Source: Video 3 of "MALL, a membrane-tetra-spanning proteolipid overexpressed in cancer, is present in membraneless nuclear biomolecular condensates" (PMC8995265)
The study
MALL is a small proteolipid predicted to cross the membrane four times. The authors made a new antibody to it, mapped where it is found in cells, and tested what happens when cells make too much of it.

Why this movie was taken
It belongs to the overexpression tests. Live cells, most likely the A431 human epidermoid carcinoma line used in the related experiments, express emerin-GFP (green). Emerin is an integral protein of the inner nuclear membrane. Left panel ("Control"): control cells. Right panel ("+MALL"): cells overexpressing intact, untagged MALL, made together with a Cherry protein used to identify these cells; Cherry is not shown in the frames seen. The cells are filmed around division. Each panel has its own clock in minutes: both start at 0, and in the last frame the left reads 16 min and the right 30 min, so the panels are not matched in time. Scale bar probably 10 µm, as in the matching figure.

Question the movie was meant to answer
Where does emerin go over time as cells divide, and does extra MALL make any difference?

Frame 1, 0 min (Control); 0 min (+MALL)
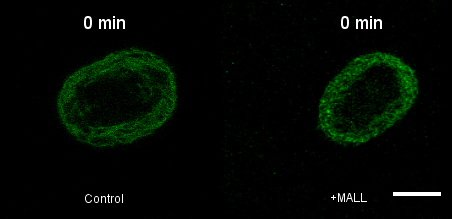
Both cells appear to be in mitosis already, with the nuclear envelope dismantled and emerin spread through the mitotic endoplasmic reticulum (ER). In interphase, emerin sits in the inner nuclear membrane, bound to lamins and the chromatin protein BAF, and would form a thin nuclear rim. Here emerin-GFP instead fills a band several micrometres thick around an elongated, emerin-poor centre. That centre probably holds the unlabelled spindle and chromosomes, which exclude ER membranes. Both cells are already oval, about 24 µm long in the control and 22 µm in the MALL-overexpressing cell, and faint curved strands lie inside both ends of the control. This suits early anaphase better than metaphase, though without a DNA marker the stage is a guess.

From other work, mitotic phosphorylation loosens emerin's contacts and lets it drift into the continuous ER. After anaphase onset in human cells, it returns first to the periphery of the segregated chromosomes and then, through BAF, gathers at their central "core" regions (PMC11926407). The experiment asks whether excess MALL, itself a membrane protein and unseen here, alters that return.

In the control, emerin traces long, roughly concentric strands, as expected for ER cisternae wrapped around the spindle. In the MALL-overexpressing cell, the band is more granular, with a few brighter spots. That could mean altered membrane organisation, but a noisier image or a different optical plane could also explain it, so it is not yet evidence of a MALL effect.

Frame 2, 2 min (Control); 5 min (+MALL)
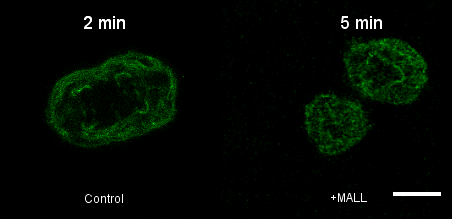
Both cells are leaving mitosis, and emerin is starting to move from the ER back toward the chromosomes. The control cell lengthens and one flank begins to indent, probably the cleavage furrow of late anaphase. Short bright emerin arcs now sit at the side edges of two presumed chromosome masses, roughly 8–11 µm apart, while the faces between those edges are still nearly bare. This fits ER membrane docking first on the periphery of each chromatin disc, as described for emerin in other human cells (PMC11926407), though chromatin is unlabelled here.

The MALL-overexpressing cell has split its ER into two rounded daughters with no emerin visible between them, so furrowing is far advanced. A bridge could lie outside this plane, so final abscission cannot be judged. The upper daughter has a thin, broken emerin line around a darker centre, probably a nascent envelope. The lower one shows only granular ER signal, perhaps because of its focal plane. Most emerin is still in the ER, but at 5 versus 2 min this is not yet a MALL defect.

Division this far along after 5 min supports the view that this cell was already in anaphase at 0 min.

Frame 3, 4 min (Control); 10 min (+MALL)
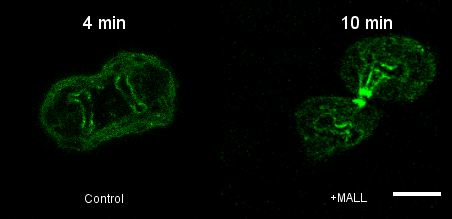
Emerin is being drawn out of the mitotic ER onto chromatin in both cells, but in the MALL-overexpressing cell much of it also gathers between the daughters. In the control, paired emerin lines now bound two slender, emerin-poor plates, most likely the separated chromosome masses seen edge-on. ER membrane has therefore spread over much of both their pole-facing and midzone-facing surfaces within about 2 min, presumably as BAF captures dephosphorylated emerin. The furrow deepens, although peripheral ER still holds much emerin.

In the MALL-overexpressing cell, emerin is brightest in two masses that have appeared since 5 min and flank a narrow dark gap between the daughters, probably either side of the midbody. Straight strands fan from one mass toward the upper nucleus, perhaps membrane aligned along leftover midzone microtubules. Both daughters also carry short, bright arcs near the presumed chromatin, probably core-like capture, and the lower one has a faint, nearly closed ring around a small dark lobe. Emerin can therefore still find chromatin, although most of each nuclear outline is not traced yet. Trapping of emerin-bearing membrane by excess MALL is possible, but the control has not yet reached this degree of cleavage and a shifted focal plane could contribute.

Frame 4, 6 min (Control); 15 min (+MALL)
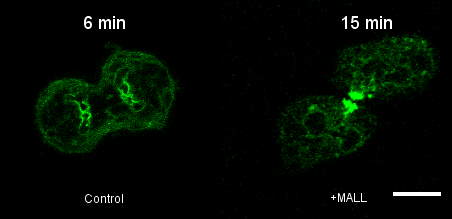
Emerin now concentrates on chromatin in the control, while in the MALL-overexpressing cell its brightest pool stays at the intercellular bridge even as rims form around the nuclei. The control's paired lines have become brighter, knotted and branched across each presumed chromosome mass. This fits strong BAF-dependent capture at the core regions of early telophase, with membrane perhaps also folding between chromosomes that have not yet merged into a smooth surface. Peripheral ER still carries emerin, and the furrow is deeper on one flank than the other, leaving a waist of about 11 µm.

In the MALL-overexpressing cell, both masses beside the narrow gap persist and the lower one roughly doubles in area, with a small spot beside the upper one. Their persistence for 5 min makes a passing focal effect less likely and strengthens the case for retained membrane. The straight strands have given way to a loose meshwork, perhaps as midzone microtubules disassemble. The bright arcs near the nuclei have faded, while the lower daughter now shows a nearly closed emerin ring around one dark lobe and a second loop beside it, probably lobes of one re-forming nucleus. Emerin may be spreading from core-like patches into a new envelope, so its return is not blocked, though a focal shift could also dim the arcs.

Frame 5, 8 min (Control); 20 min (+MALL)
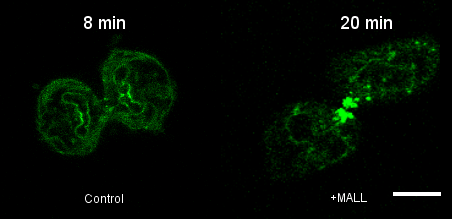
The control cell is now smoothing emerin into nuclear envelopes, while the MALL-overexpressing cell builds nuclear contours but still holds its brightest emerin at the bridge. In the control's left daughter, the knotted lines have become a nearly continuous contour around the presumed chromatin, with one bright stretch on the pole-facing side, as expected of a core region. The other daughter has a bright centre with looping extensions. The furrow has narrowed to a neck about 6 µm wide carrying only small, weak spots.

The control therefore cleaves without comparable bridge masses so far, which favours a MALL effect, but its neck is still broader than the narrow junction of the MALL-overexpressing cell, and each condition is one cell. The masses persist but look more lobed, with several spots now beside the upper one, perhaps compact membrane clusters breaking up or vesicles gathering there. A thin contour now traces much of the upper nucleus, and the lower daughter keeps its ring around the dark lobe, with a longer outline around the neighbouring lobe. Emerin is thus reaching the envelope in both daughters despite the retained pool.

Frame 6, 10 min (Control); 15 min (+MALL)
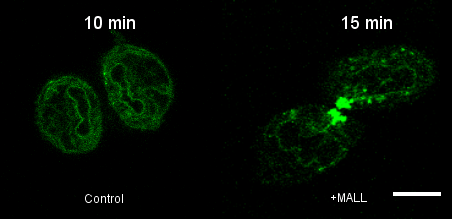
The control is completing its emerin-labelled envelopes, while bright emerin remains at the bridge of the MALL-overexpressing cell alongside clear nuclear contours. In both control daughters, emerin now follows a nearly continuous, still folded contour, and the intense core stretches have evened out. This suggests that emerin has spread laterally through the reforming inner nuclear membrane as core binding relaxes. Emerin also remains in the peripheral ER. The daughters look separate with no bright masses between them, a fairer comparison than before, but a thin bridge without emerin or out of focus could remain, so abscission is unproven.

The +MALL clock steps back from 20 to 15 min, yet the cell carries on its earlier trends: the masses keep drifting the same way and the lower nucleus opens out further. This is not a repeat of the first 15 min image, so a mislabelled 25 min is likely. Both masses are still present. The upper nucleus has a longer contour, and a beaded strand runs from its mass along the nuclear flank, perhaps ER linking the two. In the lower daughter, emerin now outlines most of a broad, lobed nucleus. Emerin thus reaches chromatin in both daughters despite the retained pool, and a complete block is unlikely.

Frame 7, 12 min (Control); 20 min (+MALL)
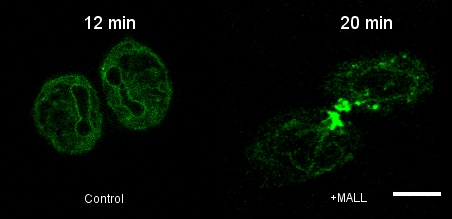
The control nuclei are now expanding inside largely formed envelopes, while the MALL-overexpressing cell keeps remodelling its bridge-side emerin without clearing it. In the control, the emerin contours open out and their lobes round up, with the area enclosed by one of them growing by about a quarter in 2 min. This is probably early nuclear growth, driven by chromatin decondensation and protein import as the envelope seals and supported by membrane from the emerin-bearing ER around it. Import and sealing are not measured here.

In the +MALL cell, the upper mass opens from a compact body into lobes around dark gaps, and bright spots now sit beside it along the nuclear flank. It may be shedding membrane clusters, or showing a convoluted sheet in a new focal plane. The lower mass stays dense, with faint strands leading toward the nucleus. Emerin follows most of the upper nucleus as a broad oval contour, while the lower nucleus is only partly outlined and dimmer than before. The envelope and bridge pools thus coexist, and probably exchange slowly.

The label 20 min recurs, but it follows the repeated 15 min in the usual 5 min step and the cell has changed since its first 20 min image. The clock was probably set back by 10 min, which would make this about 30 min.

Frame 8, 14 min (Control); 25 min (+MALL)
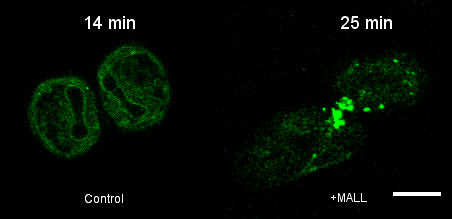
Emerin in the control is now settled in the envelope, while in the MALL-overexpressing cell it stays in compact clusters by the bridge. The control nuclei keep their closed contours, which look wider and smoother, one of them by about a fifth in enclosed area, but still constricted into lobes, as expected if decondensing chromatin slowly unfolds them. Emerin-bearing ER still fills the cytoplasm around them.

At the 25 min label both +MALL masses remain, so by the labels alone this pool has lasted at least 15 min since 10 min, and probably 25 min if the clock was set back. The lower mass has become knobbly and pinched, and a separate spot lies near it. Two bright spots persist beside the upper nucleus, although the strand and contour near them have faded. Discrete membrane clusters, perhaps shed from the masses, now seem likelier than beads on continuous ER. In the lower daughter, emerin marks fine strands that meet at its outer flank, with a bright spot on one of them, perhaps ER drawn out as the cell spreads.

The upper nuclear interior is no longer dark where the contour has faded, so the image plane has probably moved from the middle of the nucleus toward its surface. The fading is therefore not good evidence that emerin is leaving the envelope.

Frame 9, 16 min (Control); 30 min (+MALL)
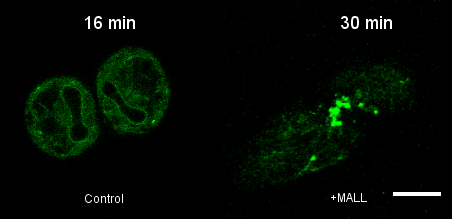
The control has finished its visible return of emerin to the nucleus, while the MALL-overexpressing cell ends the movie with emerin still clustered at the bridge. The control nuclei change little, widening slightly more. Their closed, lobed contours persist with emerin-bearing ER around them, so redistribution is largely complete, although nuclear rounding is not.

In the +MALL cell the bridge masses have lasted at least 20 min by the labels, probably 30 min if the clock was set back. The lower one has thinned at its waist into two lobes, and the two masses almost touch, so I can no longer tell whether they lie on either side of the midbody or partly span it. The same two spots beside the upper nucleus remain, supporting stable membrane clusters over passing vesicles, and the spot on the lower daughter's flank strands also persists and brightens. Several fainter spots farther out have gone, through movement, loss of focus or dispersal.

Neither daughter shows a complete rim in this last image, but the upper daughter's outline has shrunk and the cell's signal in this plane has dropped by about a fifth, as expected if focus has left the nuclei. Because both nuclei carried longer contours earlier, this does not show envelope loss. The lasting difference from the control is the extra pool at the bridge. That fits excess MALL diverting emerin-bearing membrane, but with one cell each, envelope integrity remains untested.

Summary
During mitosis, emerin leaves the dismantled nuclear envelope and spreads through the ER. As chromosomes separate, dephosphorylation and BAF binding return it to chromatin and the new envelope, first at the chromosome periphery and then at the core (PMC11926407). Both cells start with emerin in mitotic ER, probably in early anaphase. In the control, emerin docks at the side edges of the presumed chromosome masses by 2 min, lines both faces by 4 min, is brightest and knotted at 6 min, as expected for core regions, and forms nearly continuous contours by 8–10 min. The enclosed area of one nucleus then grows by roughly two thirds by 16 min, while cytoplasmic ER stays labelled.

The MALL-overexpressing cell has divided into two lobes by 5 min. At 10 min, emerin marks bright arcs near the nuclei but is brightest in two masses at the intercellular bridge. From the first 15 min label to the second 20 min label, emerin also outlines nuclear lobes, then much of both nuclei. The masses become lobed, gain satellite spots and persist to the final 30 min label, where the nuclei have probably left focus. That clock repeats 15 and 20 min, but the images differ and shapes change steadily in file order, so the end is probably about 40 min.

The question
The movie answers partly. In the control, emerin moves from ER to chromatin to a closed-looking envelope, clearest at 0, 4, 6 and 10 min. In the +MALL cell, emerin also returns to chromatin and traces much of the nuclear outlines, but an extra pool gathers at the bridge from 10 min to the end. The bright clusters hold about 15–20% of the signal in this plane, a minimum because they are saturated. The control shows only weak spots at its neck at 8 min and no masses once separated at 10 min, so timing alone does not explain the difference. The study's companion division movie, whose marker I do not know, shows similar paired bridge masses in another +MALL cell from 10 to 60 min and none in its control. This supports MALL-linked retention of emerin at the bridge, not a block of its return. Whether envelope assembly is slower or less complete is not settled: clocks are unmatched, MALL and chromatin are unseen, focus shifts, and there is one emerin cell per condition.

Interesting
1. At 10 min, straight emerin strands run from the bridge toward the upper +MALL nucleus, then give way to a meshwork. Midzone microtubules may guide or tether ER there. I am moderately sure of the strands, unsure of the cause. Filming tubulin and an ER marker, with brief late nocodazole treatment, would test it.

2. The paired bridge masses change from compact to lobed, and two satellite spots last through the final three frames. They may be stacked or clustered membranes, emerin-GFP aggregates, or emerin on stray DNA: in other cells, emerin and BAF coat cytoplasmic plasmid clusters (PMC10559310), and chromatin trapped in the bridge might act alike. I am confident they persist, not of their structure. FRAP, DNA, MALL and midbody staining, and correlative electron microscopy would distinguish these, and following abscission would show whether they delay it.

3. Control nuclei remain lobed and pinched at 12–16 min, with a rounded end lobe. The lower +MALL nucleus is lobed too at its first 15 and 20 min labels. Chromosome groups may have been enclosed before fully merging, or the nuclei may be bent through the focal plane. I am fairly sure of the outlines in this plane. Three-dimensional H2B and lamin imaging, with BAF depletion, would test this.

